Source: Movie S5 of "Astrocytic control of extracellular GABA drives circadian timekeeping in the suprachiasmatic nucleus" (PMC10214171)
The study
The authors image cultured slices of the suprachiasmatic nucleus (SCN), the brain's main circadian clock, taken from 10- to 12-day-old pups, and study how extracellular GABA, an inhibitory neurotransmitter, relates to timekeeping by neurons and astrocytes.

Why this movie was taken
The slice lacks the clock proteins CRY1 and CRY2. It carries a switchable CRY1 (pCry1.CRY1::mRuby3) that is translated only when the amino acid AlkK is supplied, and only in cells with a matching tRNA synthetase, here targeted to astrocytes by the GFAP promoter. 10 mM AlkK was added immediately before recording; a companion movie shows vehicle. Left: PER2::LUC bioluminescence, reporting the molecular clock. Right: the same slice, fluorescence of iGABASnFR, a GABA sensor expressed from the neuronal synapsin promoter (brighter when extracellular GABA rises). mRuby3 is not shown. 183 frames; frame interval and scale are not given, and no clock is printed.

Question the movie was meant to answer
After AlkK is added, do the PER2::LUC and extracellular GABA signals change over time, and if so, how do they relate to each other?

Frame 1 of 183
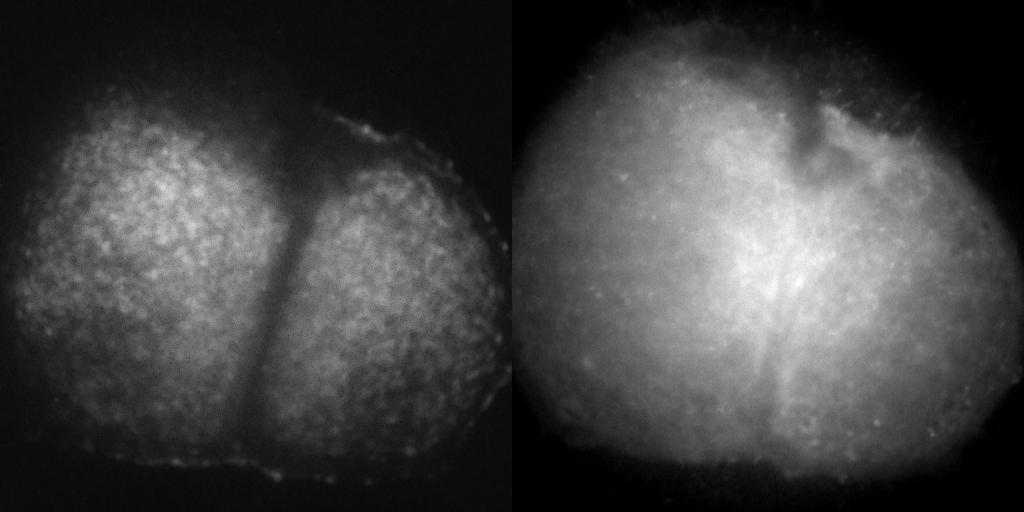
With the slice's molecular clock lacking its main repressors, nothing should yet be closing its feedback loop. In a normal SCN, CLOCK and BMAL1 drive the Per and Cry genes, and PER–CRY complexes return to the nucleus to shut that drive off, giving a cycle of about a day. Neurons, nearly all GABAergic, keep one another in step, while astrocytes run their own clocks and help set extracellular GABA through uptake and release. Without CRY1 and CRY2, Per2 transcription is largely unrepressed, which fits the substantial PER2::LUC glow here in cell-sized spots across both nuclei. The two nuclei are split by a midline strip with little PER2. It is probably fibre- and process-rich tissue, since iGABASnFR crosses it without a break; the third ventricle more likely opens at the dorsal notch above it.

AlkK has just been added, so astrocytes can begin translating CRY1; little has probably accumulated. The test is whether a loop restored in astrocytes alone can organise PER2 across the tissue and make GABA around neurons rise and fall.

The iGABASnFR signal is smooth because the sensor sits on neuronal surfaces throughout the neuropil, and it is strongest medially, where the nuclei meet. That gradient may reflect sensor expression or tissue thickness as much as GABA, so only changes over time will be informative. One frame cannot show whether either signal is rhythmic.

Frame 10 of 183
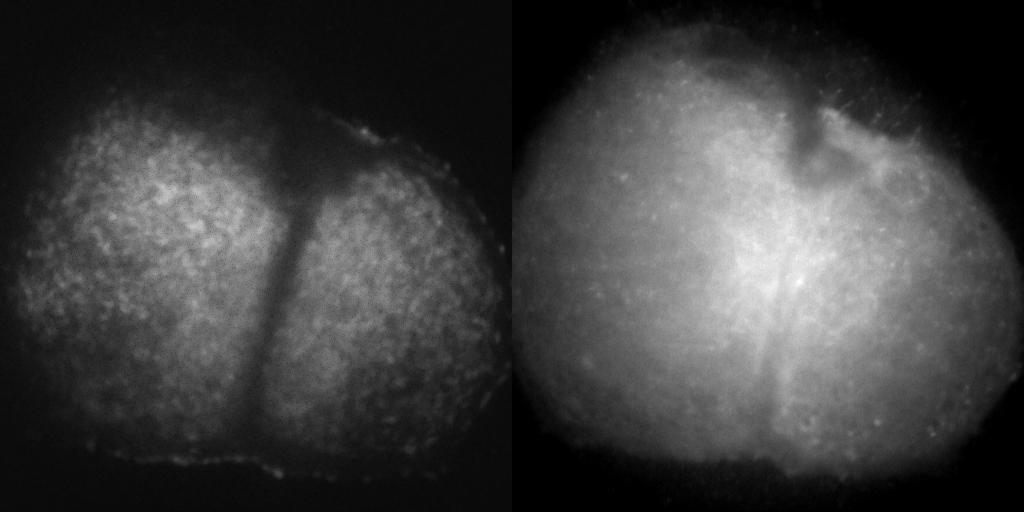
The slice is starting to lose PER2, and the loss depends on where cells sit. After a small rise over the first three frames, PER2::LUC falls by roughly a fifth in the lateral and ventrolateral cells of both nuclei, while cells on the left dorsomedial border hold their level and those beside the midline on the right lose only about 5%. The same cell-sized spots persist. With a short-lived reporter like this, a fall means that synthesis no longer keeps pace with breakdown.

Newly translated CRY1 repressing *Per2* is one explanation, since inducing CRY1 lowers PER2::LUC within hours in CRY-deficient SCN (PMC6310849). Here, though, direct repression should be confined to astrocytes. If most of these cells are neurons, as is likely in the SCN, a widespread fall would need astrocytes to signal to them. Handling or fresh medium could also shift PER2 or luciferase output, but the vehicle slice, after its first frame, does not fall over the same number of frames.

Around the neurons, iGABASnFR dims by about 2–4% everywhere, with its medial gradient unchanged. Extracellular GABA may be easing down, but sensor bleaching could do the same. One shallow decline is not yet a rhythm, nor a clear link between the signals.

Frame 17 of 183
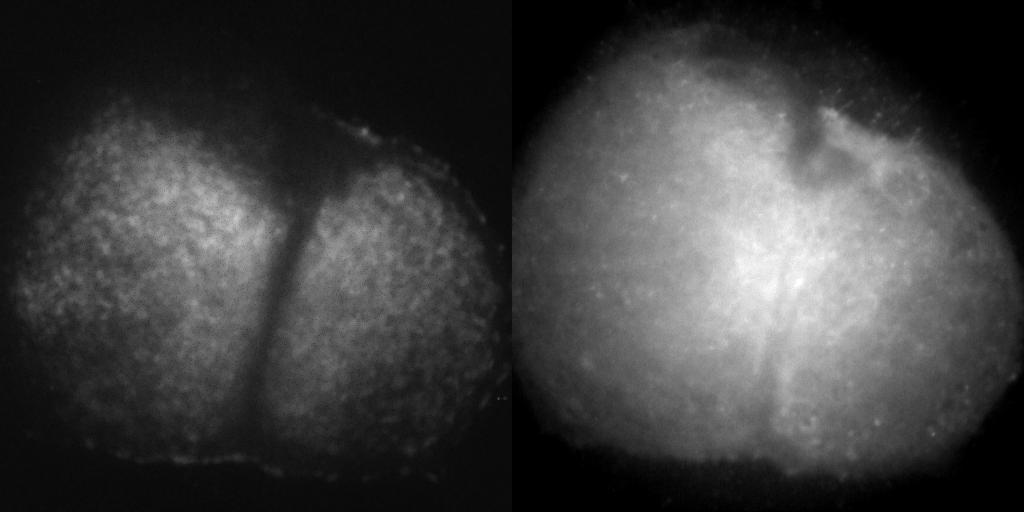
The slice is still losing PER2, but unevenly, and both nuclei share the same pattern. Lateral and central cells lose a further 11–18% of their PER2::LUC on each side, ventrolateral cells a similar amount, while the left dorsomedial border holds its level and the right medial cells lose only about 7%. The brightest zone on the left therefore now sits closer to the midline. Local groups of cells are shifting their balance of PER2 synthesis and breakdown at different times, but the matching order in the two nuclei suggests a regional rule rather than uncoordinated clocks. Astrocytic CRY1 could be building up unevenly, but mRuby3 is not shown, so that is a guess.

Extracellular GABA moves the other way: iGABASnFR brightens by about 4–7% in every region, more than recovering its earlier dip. Bleaching cannot brighten a sensor, so GABA around the neurons has probably risen, at least modestly. PER2 falling while GABA rises is a first sign of opposed movement, but neither has yet turned around, so no cycle or phase relationship can be claimed.

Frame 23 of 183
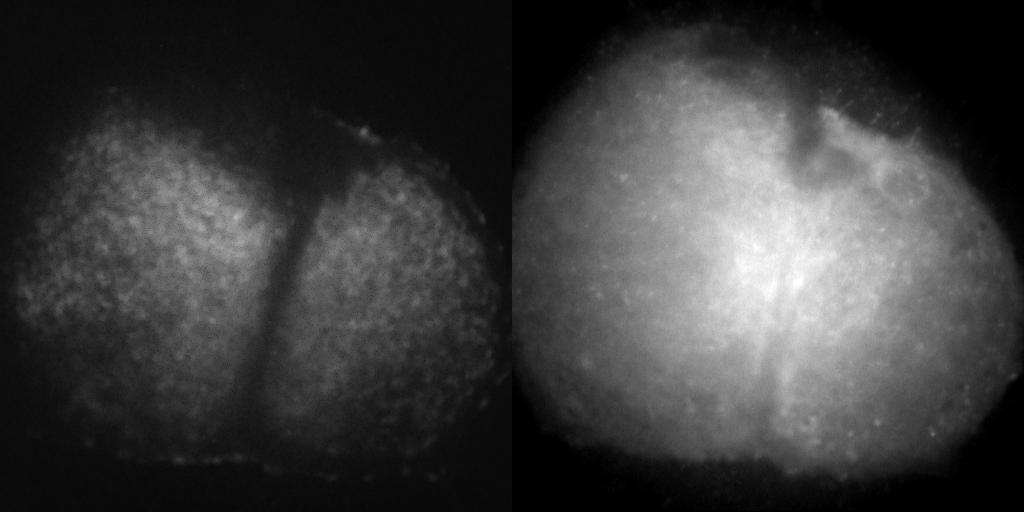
The slice keeps losing PER2, and the loss is now shared by every region. The dorsomedial cells of the left nucleus, which had held their glow, drop by about 15% in six frames, and PER2::LUC falls by 13–20% across the right nucleus. Ventral cells in both nuclei are darkest. The same cells remain recognisable, so this looks like lower PER2 output rather than cell loss. The unevenness noted earlier therefore reflects regions starting to fall at different times, with the dorsomedial cells latest, and is weaker evidence for uncoordinated clocks.

A spreading, accelerating decline would suit CRY1 accumulating in astrocytes, where the *Cry1* promoter should start out largely unrepressed, followed by a signal to neurons. A slice-wide response to handling or medium remains possible.

Extracellular GABA has not followed PER2 down: iGABASnFR gains another 1–2.5% throughout the slice and is levelling at a raised value. The signals have now moved in opposite directions across two intervals, but PER2 has not yet rebounded, so restored cycling is still unproven.

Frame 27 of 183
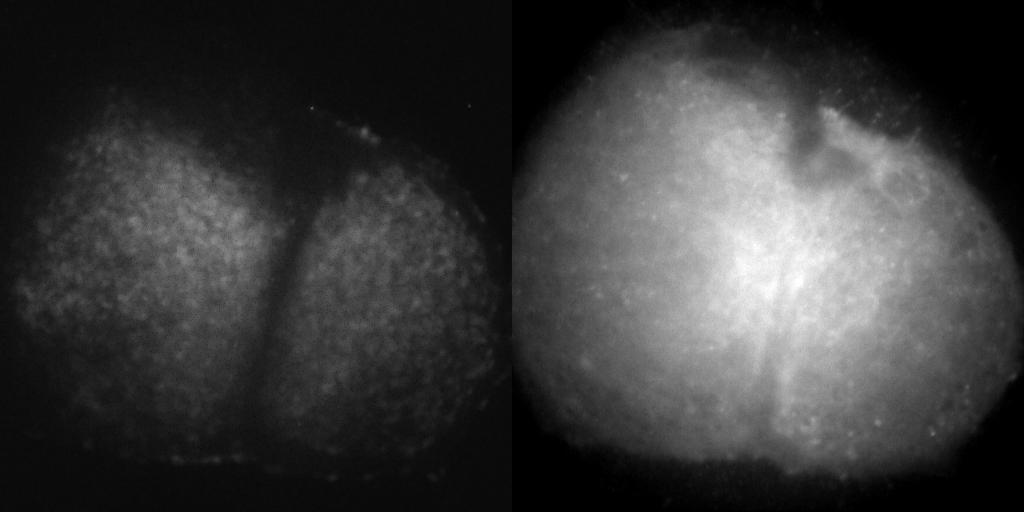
The slice's PER2 level is now falling fast, with no sign yet of recovery. PER2::LUC drops by 16–23% in only four frames on both sides of the midline, about twice the earlier rate, and the left dorsomedial cells are among those losing most, so they stand out less. The fall is shared between the nuclei, so PER2 production is probably being turned down across the network rather than in a few cells. Astrocytic CRY1 acting on neurons through a secreted signal would fit an effect that needs time to build; a response to the medium change should be strongest at the start and then fade. A restored feedback loop should eventually let PER2 climb again as CRY1 is degraded, whereas a simple settling response should level off.

Extracellular GABA holds the raised level it reached as PER2 began to fall, with iGABASnFR changing by less than 1%. GABA release and uptake, the latter largely through transporters on astrocytes, therefore seem nearly balanced, and GABA is not tracking PER2 downward.

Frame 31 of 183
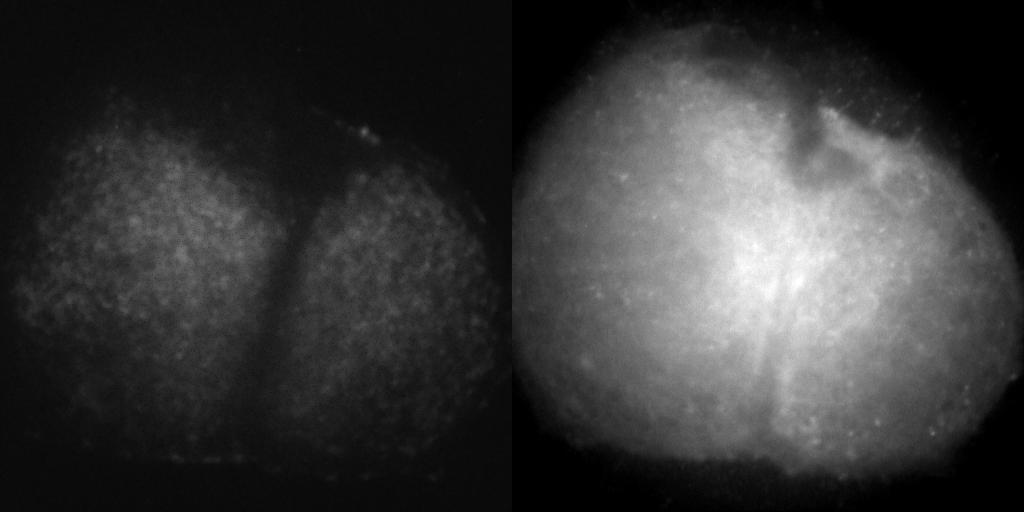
The slice is still losing PER2 at its steepest rate, and there is no trough yet. PER2::LUC falls by a further 17–24% in four frames, at a similar pace near the midline and in lateral and ventral cells, while the left dorsomedial and central cells remain brightest. Since every region now drops together, the cells are probably sharing a common reduction in PER2 output rather than passing through widely separate phases. The slice has lost about 60% of its starting signal, whereas the vehicle slice loses less than a tenth over the same number of frames, so handling, medium or luciferin use are unlikely to be the main cause. A rebound would further favour renewed clock function.

Extracellular GABA shows no clear change from its raised level, with iGABASnFR and its medial gradient steady. In intact SCN slices, GABA is reported to be highest in circadian night, when neurons fire least and PER2 is past its peak (PMC7616557). GABA staying up while PER2 falls is compatible with that relationship, but one such pairing cannot establish it.

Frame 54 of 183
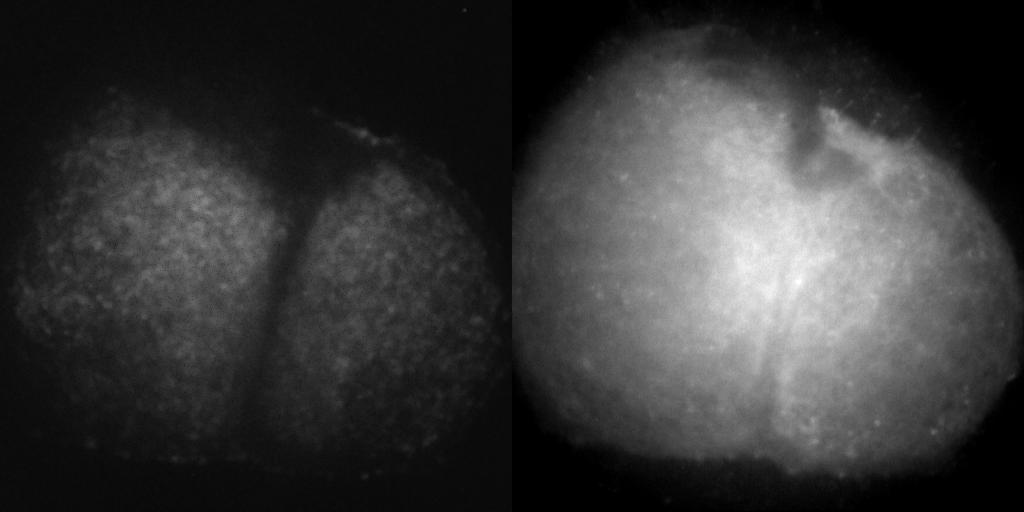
The slice's PER2 decline has now turned around. PER2::LUC sinks to a shallow trough near frame 41, about 40 on the left and 44 on the right, then climbs in both nuclei, most clearly in the dorsal and dorsomedial cells, while the right lateral cells have barely begun to recover. Luciferin loss or simple settling after the medium change cannot explain this recovery, which supports a delayed feedback loop: CRY1 represses *Per2*, is degraded, and lets transcription resume. Because the two nuclei rebound within a few frames of each other, cells are probably being coordinated, plausibly by astrocytes signalling to neurons that still lack CRY. One trough could still be a transient, so a further peak and fall are needed to show cycling.

Extracellular GABA peaks close to the PER2 trough, slightly before it: iGABASnFR edges up to a maximum near frame 38, then drops by about 5% as PER2 recovers, in all regions and somewhat more beside the midline. GABA has therefore risen as PER2 fell and fallen as PER2 rises, perhaps through greater astrocytic GABA uptake, but bleaching could add to this dimming.

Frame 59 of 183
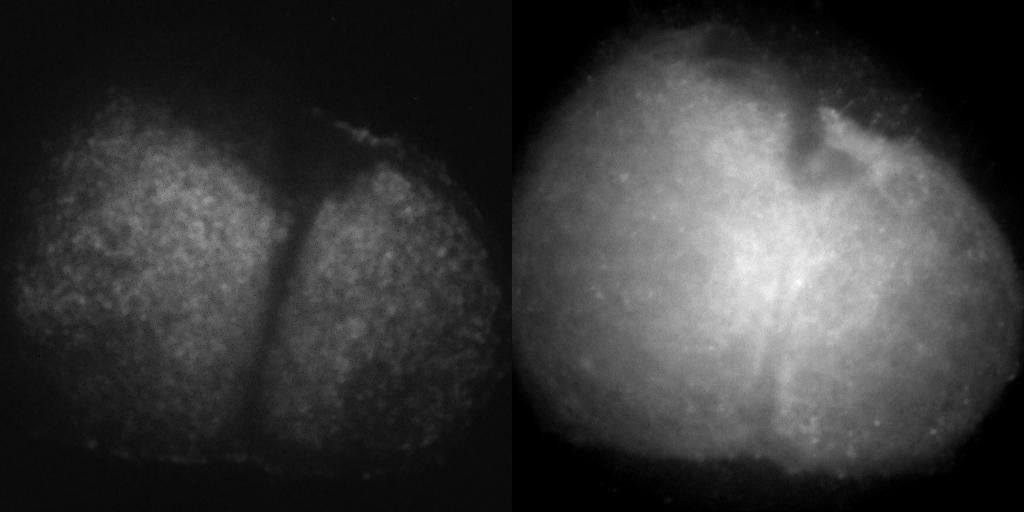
The slice is still building PER2, and the recovery now includes the whole network. PER2::LUC climbs by 15–20% in the left nucleus in five frames and by 20–40% over most of the right, including the ventral cells beside the midline and the lateral cells whose trough came latest. Ventrolateral cells remain dim in absolute terms but rise in proportion. The rise in the same recognisable cells points to synthesis outpacing breakdown across an intact population, with dorsomedial cells a few frames ahead.

In astrocytes, waning CRY1 could be releasing CLOCK–BMAL1 on *Per2*. Neurons should still lack CRY, so their PER2 probably rises by another route: in other work, firing and calcium entry drive *Per* genes through CREB.

Extracellular GABA eases down a little more, with iGABASnFR 1–2.5% dimmer throughout. Less GABA would lift inhibition from neurons and could favour that calcium drive, linking astrocytic timing to neuronal PER2. Bleaching may contribute, although the sensor brightened earlier as PER2 fell; GABA recovering when PER2 next falls would be the stronger evidence. PER2 has not yet peaked.

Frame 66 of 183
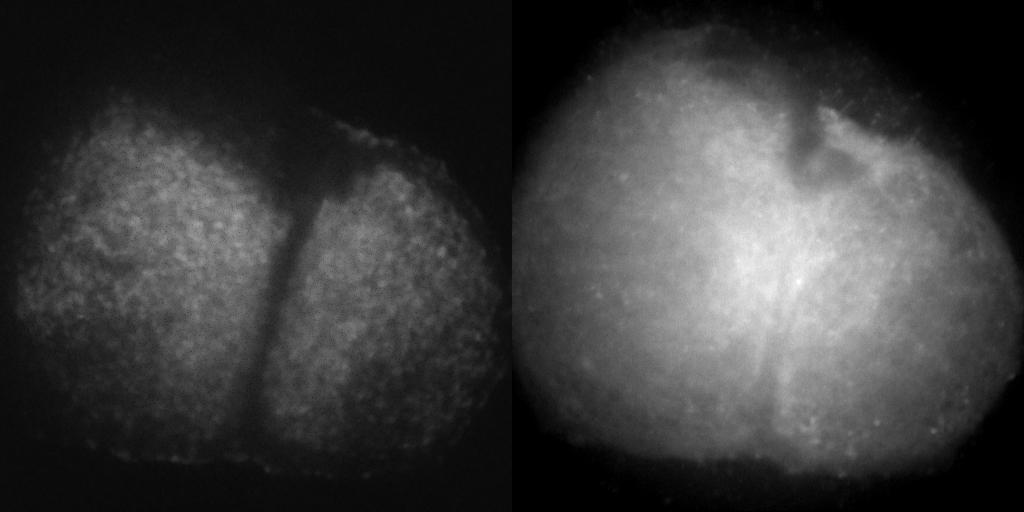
The slice is still accumulating PER2, but the rise is slowing in the cells that led it. In the left dorsomedial cells and the dorsal right nucleus, PER2::LUC gains 10–16% and then levels off over the last frames, while the right nucleus beside the midline and the lateral cells on both sides still climb by about 17–28%. Ventrolateral cells gain in step but remain low. Synthesis and breakdown are probably coming back into balance first in the dorsomedial cells. A graded order like this fits the wave of expression that starts dorsomedially in intact SCN (PMC7616557); differences in reporter level alone would not shift the time of levelling.

If astrocytic CRY1 is driving this, its repression should be building again as PER2 accumulates, but mRuby3 is not shown. No slice-wide fall has begun, so this is an approaching peak at most.

Extracellular GABA has stopped easing and sits at a low level, with iGABASnFR unchanged to within half a percent and a minimum near frame 64. Low GABA close to high PER2 is the converse of the earlier trough, which is compatible with the signals moving in opposition.

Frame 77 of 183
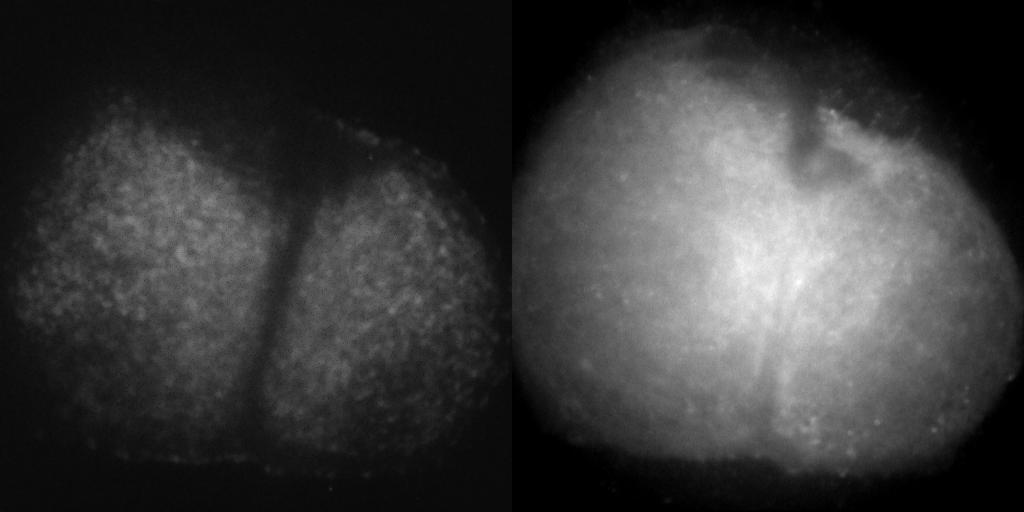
The slice has passed its PER2 peak and is losing PER2 again, so the recovery was not a one-way return to a set level. PER2::LUC peaks near frame 68, then falls by about 20–28% from frame 66 in the dorsal and dorsomedial cells of both nuclei, while lateral and ventrolateral cells lose far less. The dorsomedial cells, which levelled off first, are now the clearest to decline, strengthening the case for a spatial phase order.

A fall, trough, peak and second fall are what a restored delayed loop should produce: CRY1 probably rebuilds in astrocytes, represses their *Per2* again, and an astrocytic signal lowers neuronal PER2. A damped response to AlkK addition is still possible, and another trough and rise would argue against it.

Extracellular GABA does not fall with PER2: from its minimum near frame 64, iGABASnFR has edged up by about 1–2% in most regions. That small upturn, as PER2 turns down, makes steady bleaching unlikely as the main influence, but it is too small on its own to establish antiphase.

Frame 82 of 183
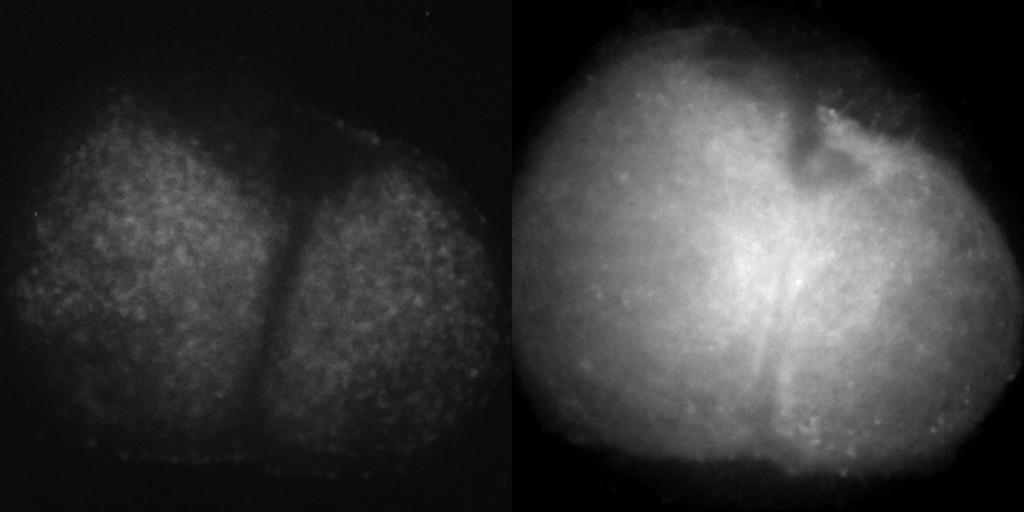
The slice is now moving down the falling limb of its PER2 cycle, and the decline has widened. PER2::LUC drops a little in each successive frame, most clearly beside the cleft in the right nucleus, including its ventromedial part. The left dorsomedial cells keep fading, and the lateral cells that had held their glow are starting to dim too. This spread supports a graded phase order within a largely shared decline, rather than independent cell clocks.

The fall looks steady, as expected if *Per2* output has been turned down and existing PER2 is being broken down faster than it is replaced. In astrocytes, rebuilt CRY1 is the likely repressor. In neurons without CRY, reduced firing and calcium drive is a possible route.

Extracellular GABA does not fall alongside PER2: iGABASnFR is level, perhaps marginally brighter around the midline. A true rise here would fit GABA restraining neurons as PER2 drops, and bleaching could not produce it, but the change is too small to claim.

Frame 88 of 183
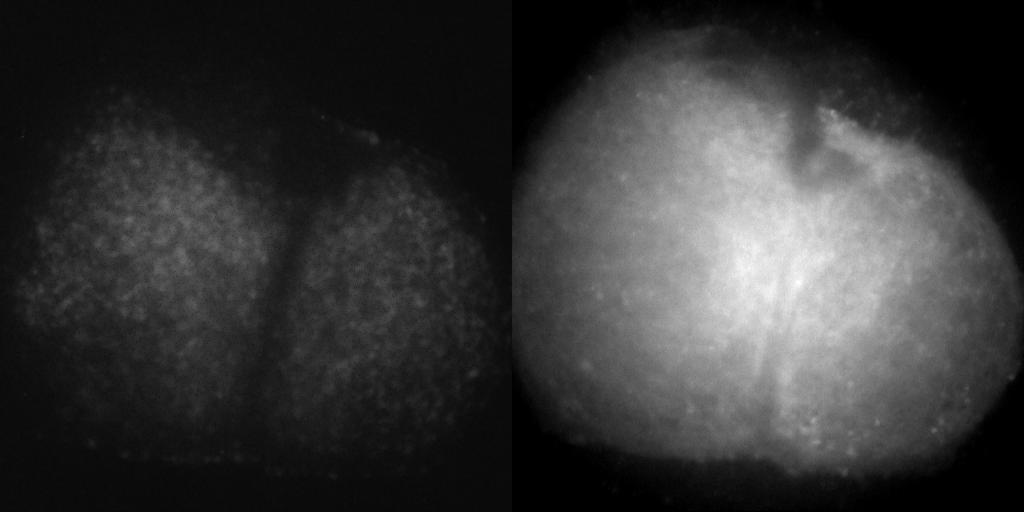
The slice is still on the falling limb of its PER2 cycle, with no trough yet. PER2::LUC drops by a further 21–31% in ventral cells of both nuclei and by about 27% beside the midline on the right, while the left dorsomedial cells lose about 15%. Those dorsomedial cells had fallen earliest, so their slower loss now means they are nearing their trough first. The brightest zone on the left has accordingly moved away from the midline into the central cells. In the first decline the same dorsomedial cells fell latest, so the regional order has changed since the loop was restarted.

PER2 breakdown still outpaces synthesis across the network, probably with CRY1 repressing *Per2* in astrocytes and a weaker astrocyte-dependent drive in neurons. The previous rise, from trough to peak, took about 27 frames. If the fall is similar, a sustained loop should reach its next trough around frame 95; continued sinking would favour a damped response.

Extracellular GABA moves opposite to PER2: iGABASnFR brightens by about 1–3% everywhere, bringing its rise since frame 64 to about 3%. This is the second PER2 fall accompanied by a GABA rise, which bleaching could not produce.

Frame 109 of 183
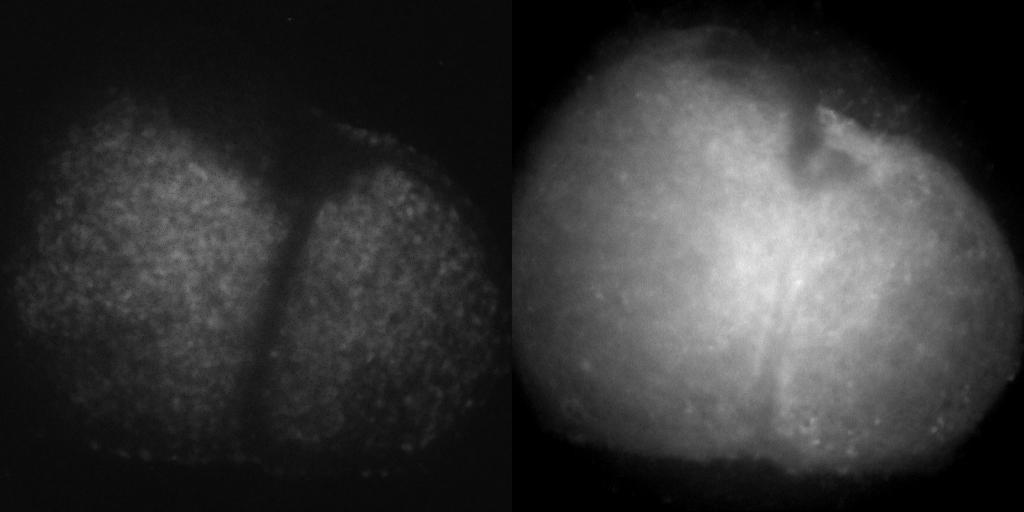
The slice has passed a second PER2 trough and is building PER2 again, which makes a restored, self-repeating loop more likely than a damped response to AlkK addition. PER2::LUC bottoms out around frames 95–99, close to the predicted time, then climbs faster from frame 102, led by the dorsal and dorsomedial cells of both nuclei while far lateral cells lag, much as in the first rise. Successive troughs lie about 56 frames apart. In other work, CRY1 alone, switched on by AlkK, gives SCN cycles of about 27.5–30 h (PMC6310849), so each frame would be about half an hour. Falling CRY1 in astrocytes is probably releasing *Per2* again, with astrocytic signals carrying CRY-less neurons along in near synchrony.

Extracellular GABA peaks at about frame 89, some eight frames before the PER2 trough, and then falls through the trough and the rise: iGABASnFR drops by about 6–8% in every region. GABA has now fallen, risen and fallen again opposite to PER2 and slightly ahead of it. Bleaching may deepen this fall but cannot make the alternation, so near-antiphase is well supported; the cause is not shown.

